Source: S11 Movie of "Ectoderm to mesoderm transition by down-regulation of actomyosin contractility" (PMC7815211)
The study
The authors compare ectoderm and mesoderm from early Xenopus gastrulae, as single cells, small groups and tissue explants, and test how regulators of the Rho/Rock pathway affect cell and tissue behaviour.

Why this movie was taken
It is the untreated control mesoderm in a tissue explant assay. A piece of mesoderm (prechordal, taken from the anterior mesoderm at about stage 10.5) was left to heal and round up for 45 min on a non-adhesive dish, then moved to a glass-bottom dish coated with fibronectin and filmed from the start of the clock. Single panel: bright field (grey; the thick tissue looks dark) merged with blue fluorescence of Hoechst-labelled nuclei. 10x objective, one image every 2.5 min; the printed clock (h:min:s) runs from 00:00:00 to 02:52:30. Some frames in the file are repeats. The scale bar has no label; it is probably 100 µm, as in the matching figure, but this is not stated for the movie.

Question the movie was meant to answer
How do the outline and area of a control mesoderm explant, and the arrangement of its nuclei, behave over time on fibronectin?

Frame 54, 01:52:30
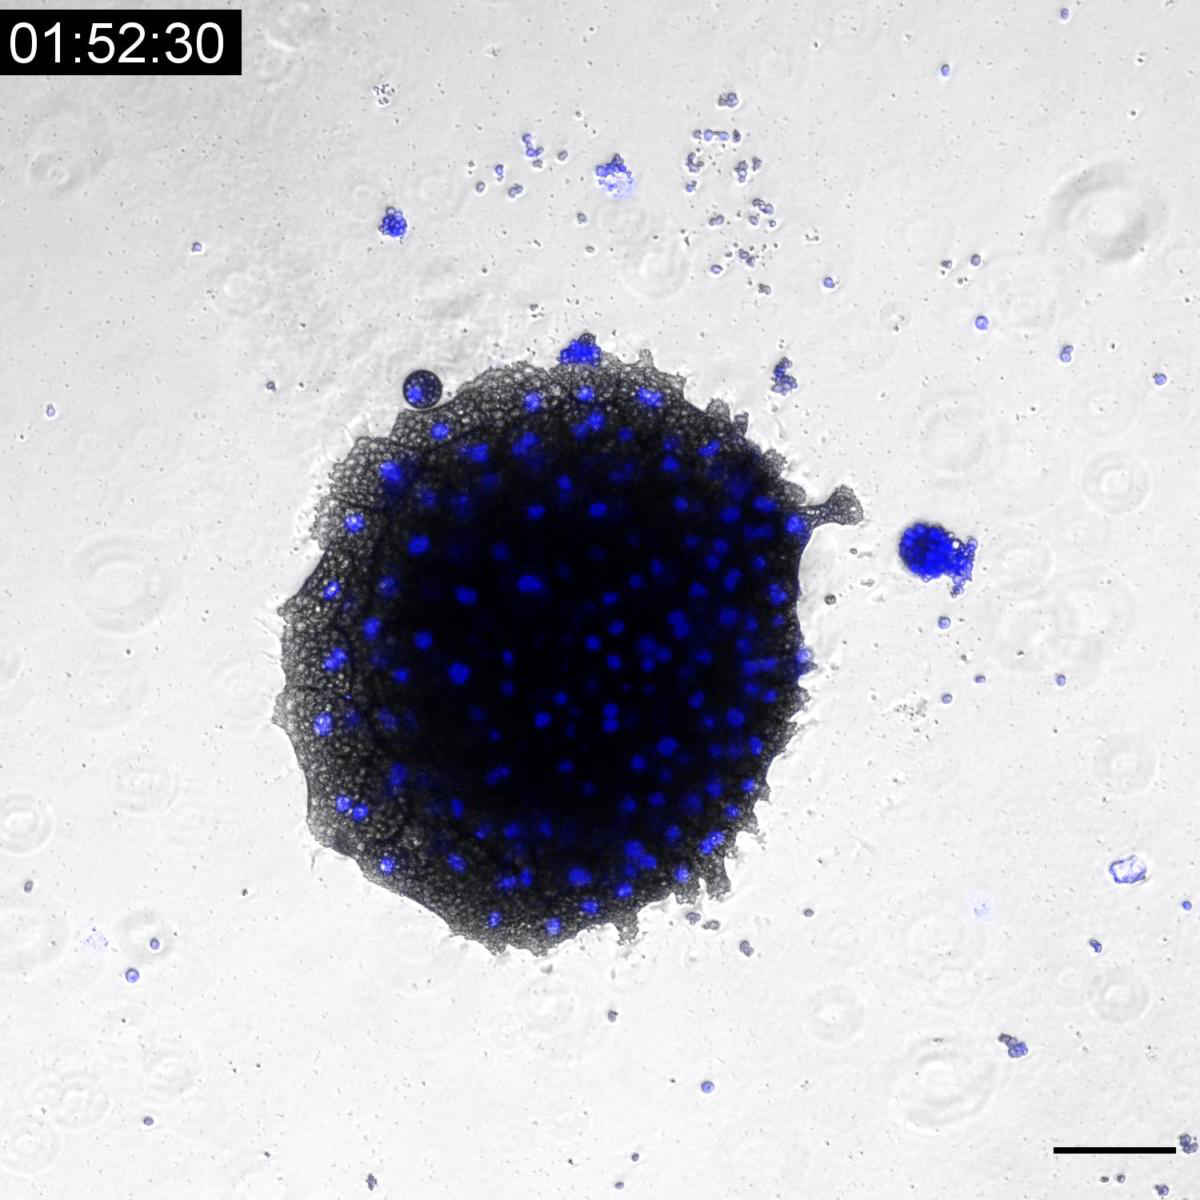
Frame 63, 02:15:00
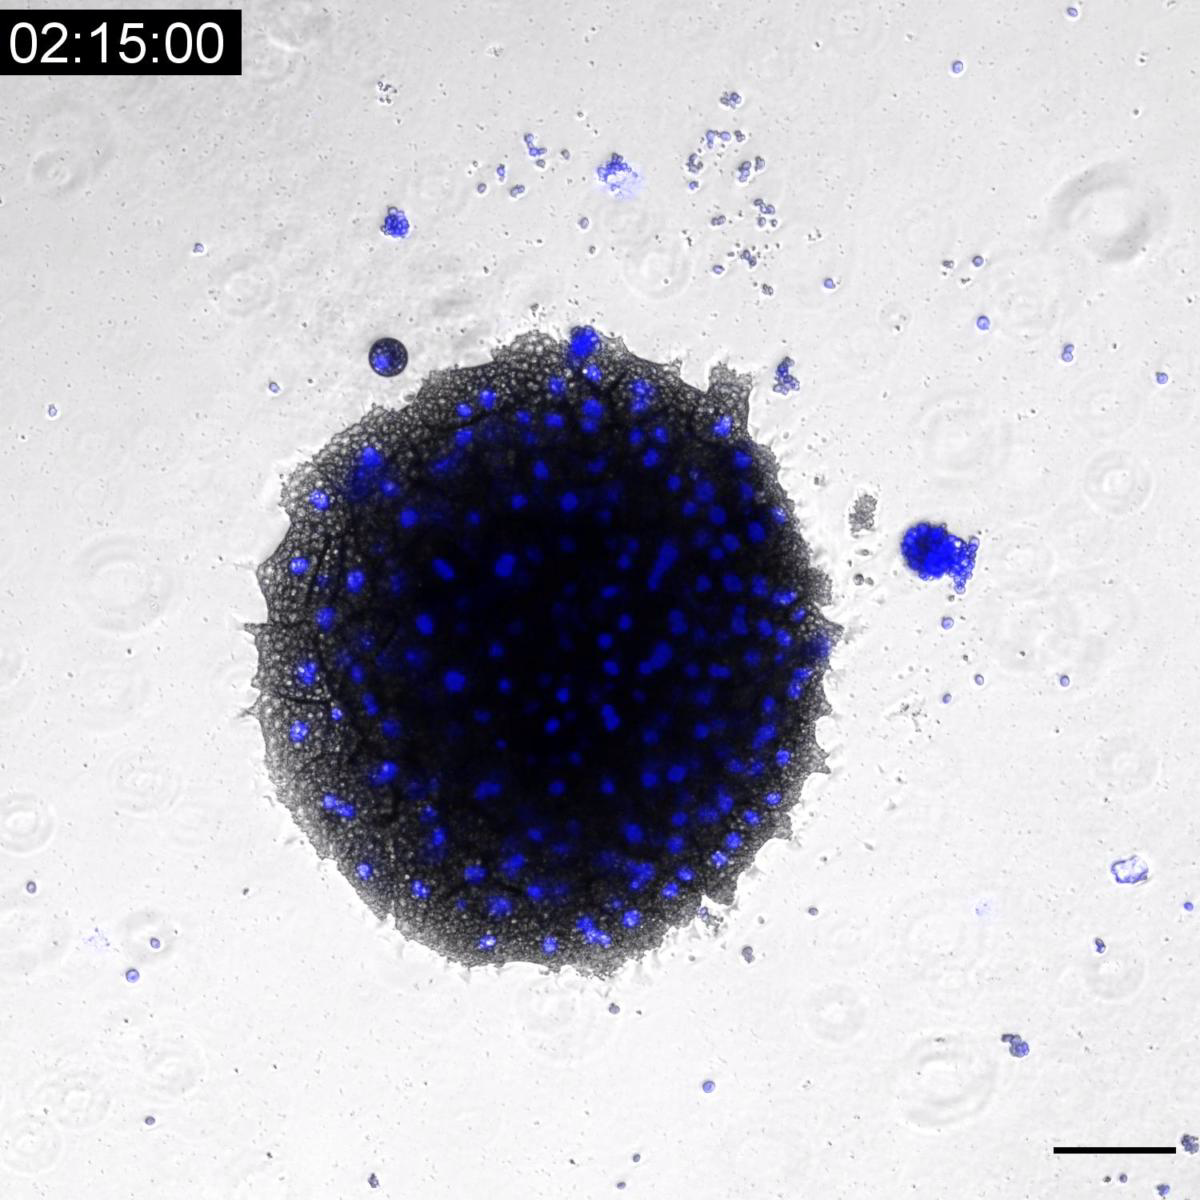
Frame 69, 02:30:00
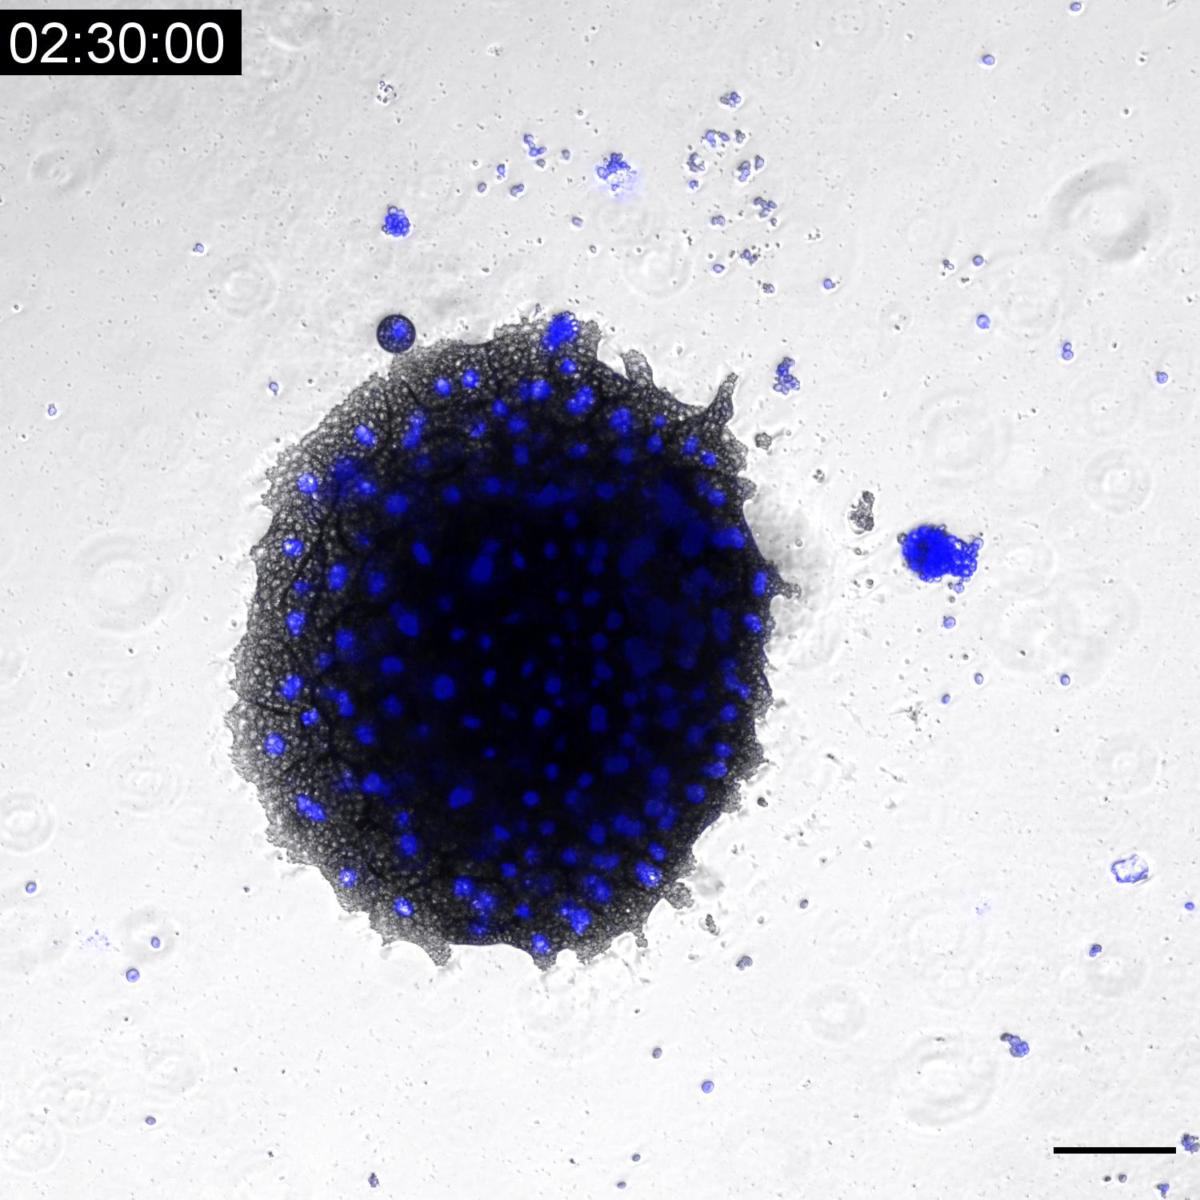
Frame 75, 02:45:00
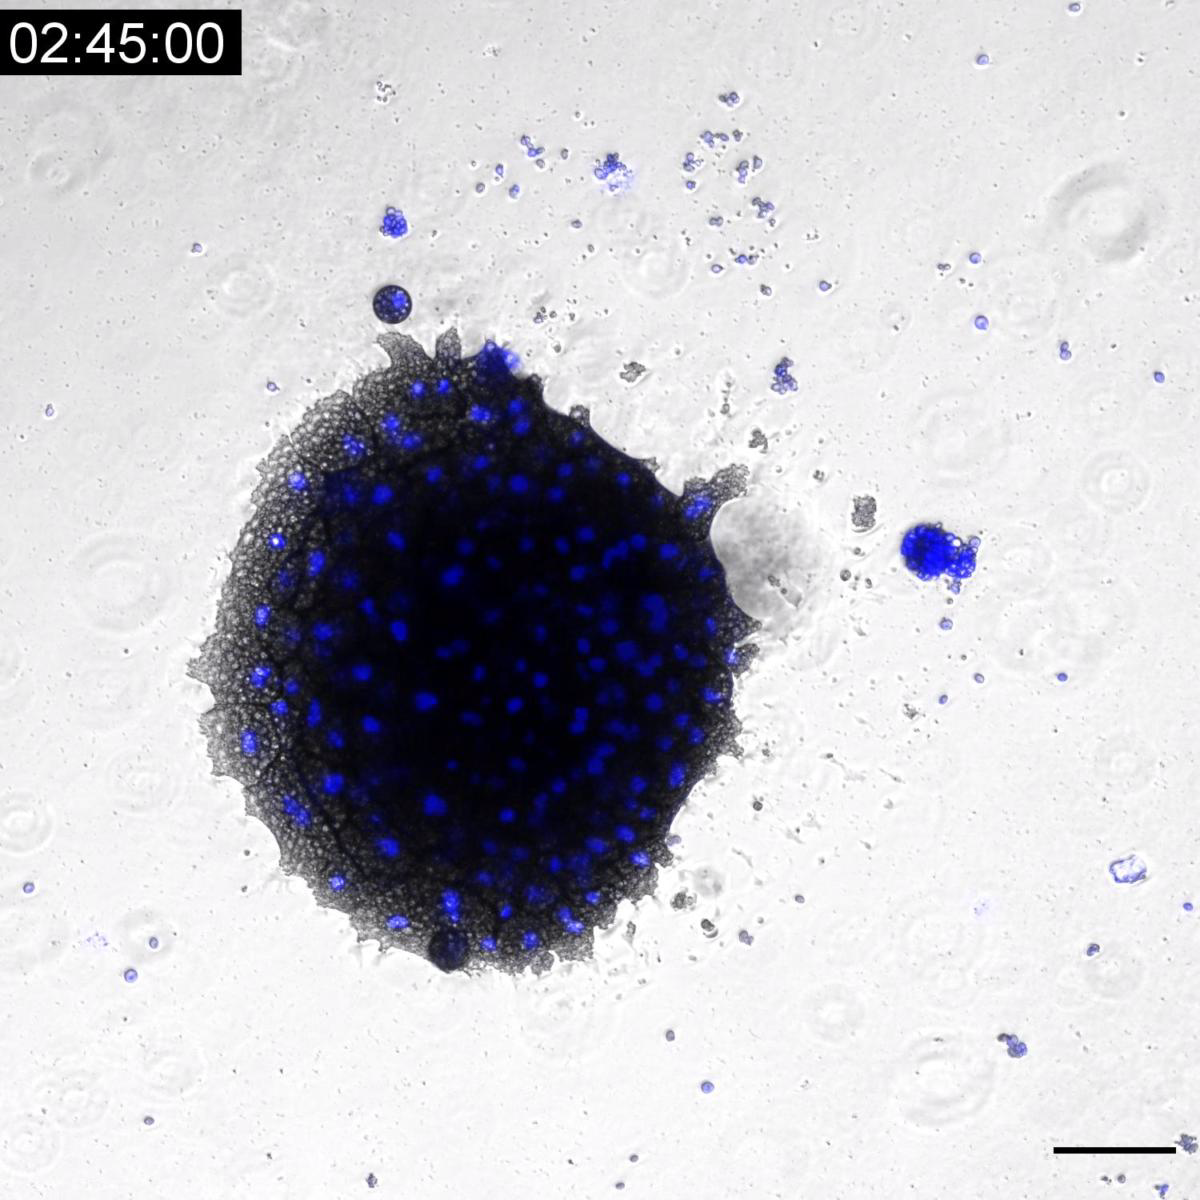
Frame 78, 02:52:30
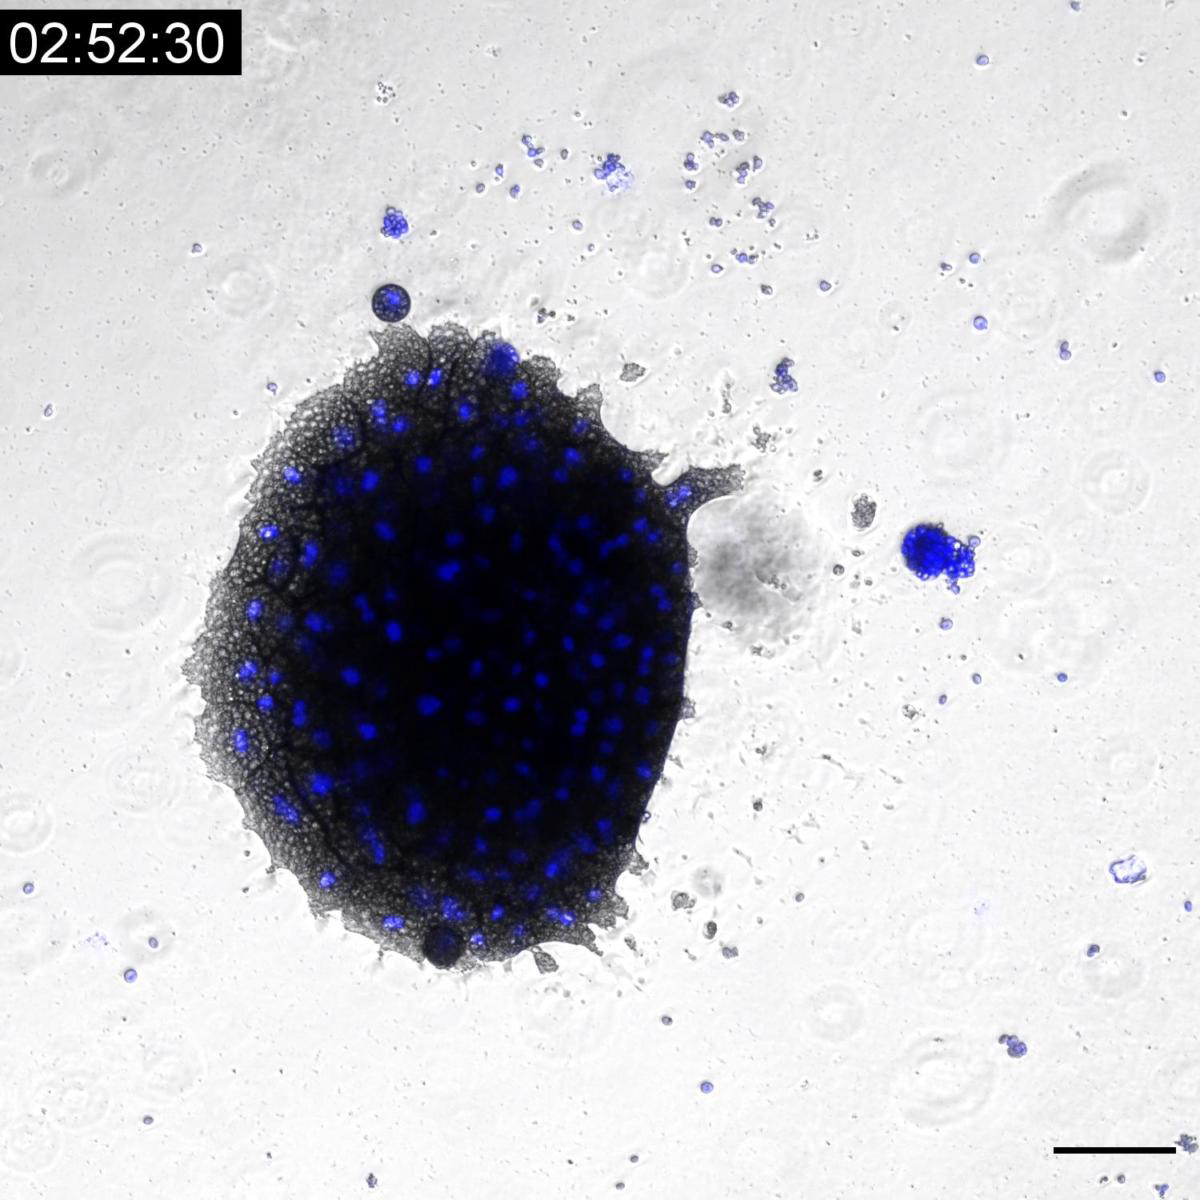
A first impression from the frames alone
A large pale rounded body emerges from beneath or beside the sheet where it detaches. Seen: nothing comparable stands at this margin earlier. A faint shadow appears at the recoiling edge by 02:27:30. As the tissue recedes, it is exposed as a grey, textured, roughly round body about one scale-bar length across, several times wider than the shed round cell. It stays in place, holds no resolved nucleus, and the tissue edge forms a smooth concave arc against it at 02:45-02:47:30. Hoechst signal in the adjacent tissue was already hazy from about 02:22:30-02:25 and resharpened after 02:32:30. Inference: this could be a fluid-filled blister or lumen trapped between tissue and glass. If so, it may have lifted the basal layer and helped cause the detachment, adding a hydraulic term to the adhesion-versus-contractility balance. A lysed cell mass, a large bleb or overlying floating material could look similar.

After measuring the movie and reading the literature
Grey patch is probably leaked cell debris
In one film of a frog mesoderm explant, a grey cloudy patch uncovered when the tissue pulled back stays fixed in the dish and was partly visible about 20 minutes earlier, so it is more likely shed or leaked cell material than a fluid blister that lifted the tissue, although its make-up and height were not tested.

Two deciding tests could not be run: what the patch is made of, and whether it lies above, below or beside the tissue. Everything here rests on one explant.

The right side of the explant retracts sharply at 02:27:30 (frame 68) and again at 02:45. As it withdraws it uncovers a grey, grainy, roughly round patch about one scale bar wide. The patch is real. The question is whether it was a fluid pocket that helped peel the tissue off.

It behaves as something fixed in the dish. Each point keeps nearly the same brightness once uncovered, while the tissue edge moves across it, and its outer pattern correlates at 0.85 to 0.98 with the last frame. It absorbs or scatters about a third of the light at its darkest, with no tissue over it. A clear fluid pocket should disappear once its sheet has gone.

The first reader's timing is wrong for the rim. The rim was exposed and matched the later patch at 01:52:30, 02:07:30 and 02:10 (r 0.66, 0.85, 0.77), though not in a small sample at 02:12:30. When it first formed is unclear: samples between about 00:22 and 00:55 disagree with one another, so permanent dirt under the dish is not excluded.

Support for a blister is weak. Nuclear haze is slight; it starts one frame before the recoil but is lowest after it. The concave edge does not fit the dark core, and similar edges form elsewhere. Tissue partly advanced back over the footprint. The top and lower right flanks recoil too.

Looser grey clouds lie beside the explant at the upper left of this movie and in 2 of 5 other movies, the Rnd1- and Shirin-depleted mesoderm. Y27632-treated mesoderm and both ectoderm movies show none. None of the five shows a compact rounded patch, and most of these clouds change shape more than this one does. Leaked or shed cell material is therefore the best explanation, at about 70%, by inference.

The paper shows the patch, unlabelled, in Fig 9E and S8A; the S7 figure image was not opened, only its text. The paper attributes the retractions to contractility because Rock inhibition abolishes them. Adherent cell aggregates elsewhere also retract and detach repeatedly without a blister in the passages read. This is best filed as an incidental feature of explant culture. Whether trapped debris weakens adhesion was not tested.

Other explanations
1. Fluid-filled blister or lumen that lifted the sheet (about 5%). For: uncovered where the sheet recoils; the rim preceded the f68 recoil; slight nuclear haze begins at f67. Against: clear fluid should vanish once uncovered, yet a light-absorbing patch stays; tissue re-covers part of the footprint; haze is lowest after recoil; other flanks recoil too (top at f70, lower right at f72). Side views were the deciding test and could not be done.
2. Dirt below the dish or in the optics (about 12%). For: blurred, static, height unknown. Against: rim lighter and unmatched at f19-21; but f18, f23 and f28-29 partly match, so permanent dirt is not excluded.
3. Large bleb or dead mass attached to the explant (about 8%). For: round, beside the tissue. Against: no sharp boundary or resolved nucleus, does not follow the edge.
4. Floating material that drifted in (about 5%). Against: no drift f68-78, rim at f60-61.
5. Remnants torn off by retraction alone: not separable from the main explanation after f54; the rim preceded the f68 recoil but the margin had already recoiled at f51-54.

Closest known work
PMC7815211 (source; passages and figures opened): same explant, body visible but undescribed; retractions explained by contractility. PMC11285874 (nearest other paper opened, passages): adherent cell aggregates repeatedly protrude, retract and detach, then flow up and back; same kind of retraction without a blister; cell aggregates on micropatterned gels, no grey body in the passages read. PMC10690596 (abstract only): fluid-filled epithelial domes, the structure invoked; there fluid stays under a living sheet. PMC10656516 (abstract only): hydraulic microlumens in adhered vesicles; analogue only. Two searches for shed yolk or debris around amphibian explants gave no paper describing it. Left as new: nothing beyond an undescribed incidental patch in one explant.

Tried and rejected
First pre-exposure tests were contaminated by off-body debris and a tissue finger; redone with a restricted footprint, sector controls and shifted-pattern nulls. Registration on small shadow patches was unstable in several frames and not used. One script gave no output and was rerun. Texture ratio does not settle focus or material. The blue-channel measurement was cut off by the output limit. Frames 1-8 are a title card; no repeats from frame 9 on. The claim that the body was absent at about 25 min was withdrawn: early rim samples disagree with one another.

